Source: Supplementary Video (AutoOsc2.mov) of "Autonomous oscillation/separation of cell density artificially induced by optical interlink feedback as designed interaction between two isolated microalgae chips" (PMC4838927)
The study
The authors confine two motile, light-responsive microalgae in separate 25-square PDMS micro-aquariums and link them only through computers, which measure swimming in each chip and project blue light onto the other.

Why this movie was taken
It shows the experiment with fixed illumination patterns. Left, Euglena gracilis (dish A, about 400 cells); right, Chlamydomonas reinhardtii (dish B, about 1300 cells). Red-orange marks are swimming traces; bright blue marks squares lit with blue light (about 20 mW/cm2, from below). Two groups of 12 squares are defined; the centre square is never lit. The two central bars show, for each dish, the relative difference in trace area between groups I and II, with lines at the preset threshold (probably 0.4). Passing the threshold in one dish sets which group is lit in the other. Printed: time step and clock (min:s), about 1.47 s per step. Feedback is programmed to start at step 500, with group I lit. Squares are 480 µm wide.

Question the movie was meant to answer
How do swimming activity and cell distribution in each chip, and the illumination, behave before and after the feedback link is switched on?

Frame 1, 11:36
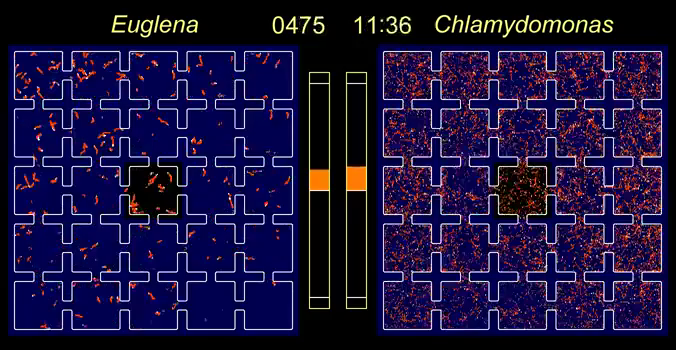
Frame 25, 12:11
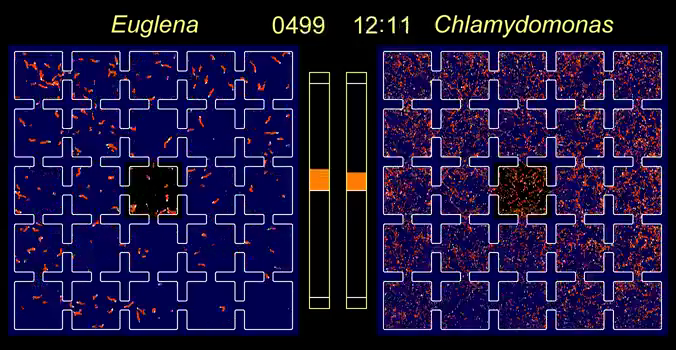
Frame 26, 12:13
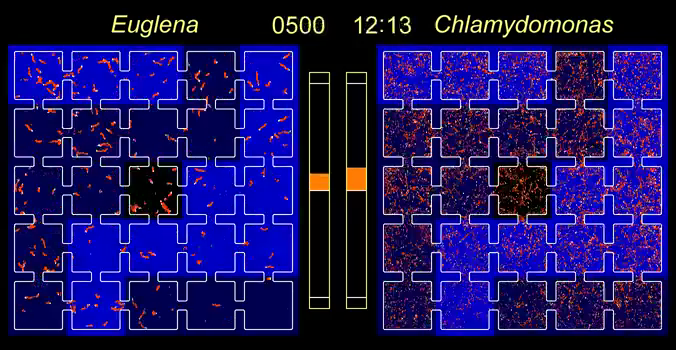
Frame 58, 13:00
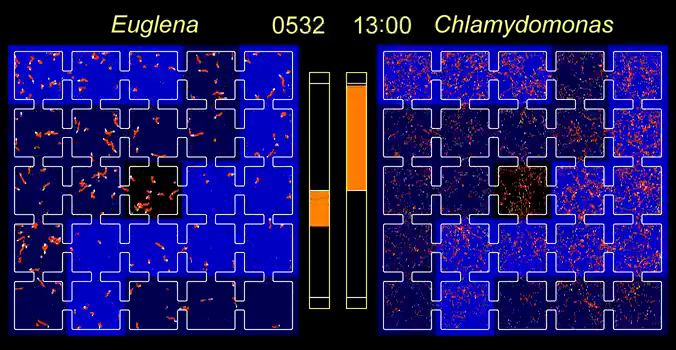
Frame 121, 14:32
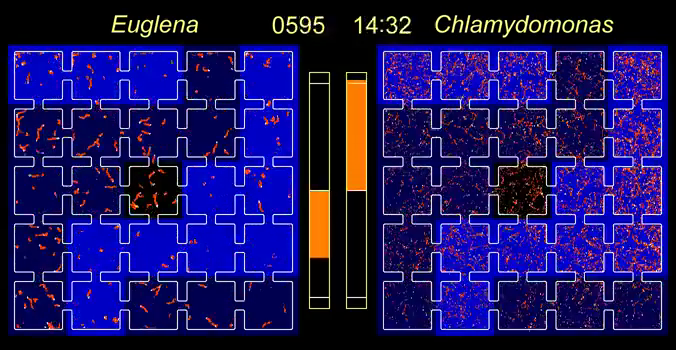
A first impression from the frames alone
Chip-wide pause in Chlamydomonas swimming after the first light only. Seen: traces thin across the whole chip within about 20 s of the first light, to about a fifth of the earlier trace area by my notes, including squares that received no projected light. The sheet at 12:38 is nearly empty compared with 12:13. Neither later flip (16:44, 20:54) gives a comparable collapse. Known: a sudden light step-up can cause a brief photoshock stop in Chlamydomonas, but that is normally about a second and should be confined to stimulated cells. Inference: scattered light, a slower dark-adapted response, or a signal reaching unlit cells may cause a long pause that occurs only from a dark-adapted state. A change in imaging or detection at feedback onset could mimic it.

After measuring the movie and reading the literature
First blue light slows algae across whole chip
In this one recording, when blue light first came on in half of the squares, Chlamydomonas swimming traces thinned within about 20 seconds in all 25 squares, lit or not, and full activity returned only in the directly lit squares.

Three tests that a cause would need cannot be run here: stray light was not measured, raw video is missing, and the movie holds one dark-to-light event with no second movie. What follows is a description of that event; its cause is inferred.

Before step 500 Chlamydomonas swims actively in all squares. Half of the squares are then lit blue. The paper says lit cells are rapidly activated and unlit cells hardly change. In the movie, after about 5 s, traces thin in 25 of 25 squares, lit, unlit and never-lit centre, with a minimum at about 22 s. Bright-trace area falls to about a fifth. Mean red, which matches the authors' printed bar (r = 0.9985), gives a fairer 38% for the chip: 40% lit, 30% unlit.

'Pause' fits only the lit squares, which are back within about 46 s and reach 107%. Unlit squares recover partly, to 54%, and the centre to 68%. At the two later flips, 0 of 24 newly lit squares fall below 87%, against 12 of 12 falling to 32-45% the first time. Those later squares already start low, so the comparison is not perfectly fair.

A detection change is the main rival. A uniform one fails: the lit/unlit ratio moves from 1.20 to 0.88 and then above 2, and lit squares reach half-fall earlier (frame 32.0 against 34.3, p = 6e-5). A nonlinear or local one is not excluded.

I favour, at about even odds, a response to weak blue light over the whole chip, later overridden by strong direct light. Total projected light rises only at the first step; at flips it moves. This is also why the first reader's dark-adaptation idea cannot be separated. Blue-light flagellar adhesion is a known candidate, not seen here. Evidence against my reading: no relation to the number of lit neighbours, no earlier onset in lit squares and no shortening of Euglena traces in unlit squares. Edge scatter is thus unsupported; a uniform leak is assumed. Cells swimming vertically away from the light may contribute. Photoshock in lit cells alone is ruled out, because 13 of 13 squares without direct light fall.

All seven figures and the supplement were opened. None plots absolute activity; Fig 1 plots a normalised difference in which a common drop cancels, leaving a small undiscussed spike. The event is real in the published trace data, not reported in the paper, and probably a new case of a known kind of light response. Raw video with cell tracking over a series of uniform dim blue levels would settle it.

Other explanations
1. Camera exposure or trace-detection change at light-on (about 20%). For: chip-wide, coincides with light-on, unlit squares stay low, pooled onset similar in lit and unlit. Against: uniform gain fails the ratio test; 5 s lag; lit squares regain 107% with light unchanged. Non-uniform or nonlinear detection is not excluded. Blob shape was not decisive.
2. Vertical swimming away from light from below, shortening projected tracks or leaving focus (about 15%, alone or combined). For: authors state escape opposite to the light, 120 um depth. Against: lasting drop in squares without direct light; a 120 um swim takes seconds.
3. Dark-adapted state as the special cause (about 10%, first reader): possible, but confounded because the first light-on is also the only rise in total light.
4. Classic photoshock only in directly lit cells (under 5%): about 1 s, and 13 of 13 squares without direct light also fall.
5. Dim light present in all squares before step 500 and then removed from unlit ones (about 5%): Methods say feedback light was suspended; display colour of unlit squares similar before and after; lit squares would not be expected to fall.
6. Signal spreading from lit cells (about 2%): onset about equal in lit and unlit squares; no neighbour effect, though the centre is later.
7. Oxygen depletion as in PMC8633776 (about 2%): about 1300 cells over 25 squares is roughly 220 per mm2 by my arithmetic, below its critical 800 per mm2, and activity was high before light.

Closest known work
Nearest opened: PMC8633776 (passages), which avoided wavelengths below about 510-523 nm because Chlamydomonas adhere to surfaces; PMC7759384 (passages) and PMC12021028 (passages) state that blue light induces and red light reverses flagellar adhesion. All cite or follow Kreis et al. 2018 Nat Phys, NOT opened. Same: blue light can take swimming cells out of the swimming pool. Differs: none of the passages read shows a chip-wide fall with unlit squares included, or resumption under strong direct light.
PMC5471259 (passages): same strain CC-125, phototactic adaptation tau about 32 s, no dark re-adaptation in its off periods, photoshock about 1 s. Differs: accumulation, not arrest.
PMC5325543 (passages): same group and trace measure, Euglena.
PMC4838927: the source, read in full.
Left as new: the quantified chip-wide fall, faster in lit squares and recovering fully only there, n = 1 event.

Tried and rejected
Bright-pixel threshold as amplitude: overstates contrast, replaced by mean red calibrated on the printed bar. Blob shape to separate gain from motility: confounded with density. Neighbour-distance effect in 13 unlit squares: none, which goes against edge scatter. Bright-threshold per-square timing: not significant and one lit square gave an outlier of 54.4; the calibrated measure is significant. Earlier onset in lit squares: not found. Duplicate frames: none in 500. Ten literature searches; those aimed at adhesion kinetics and photokinesis gave no matching time course.

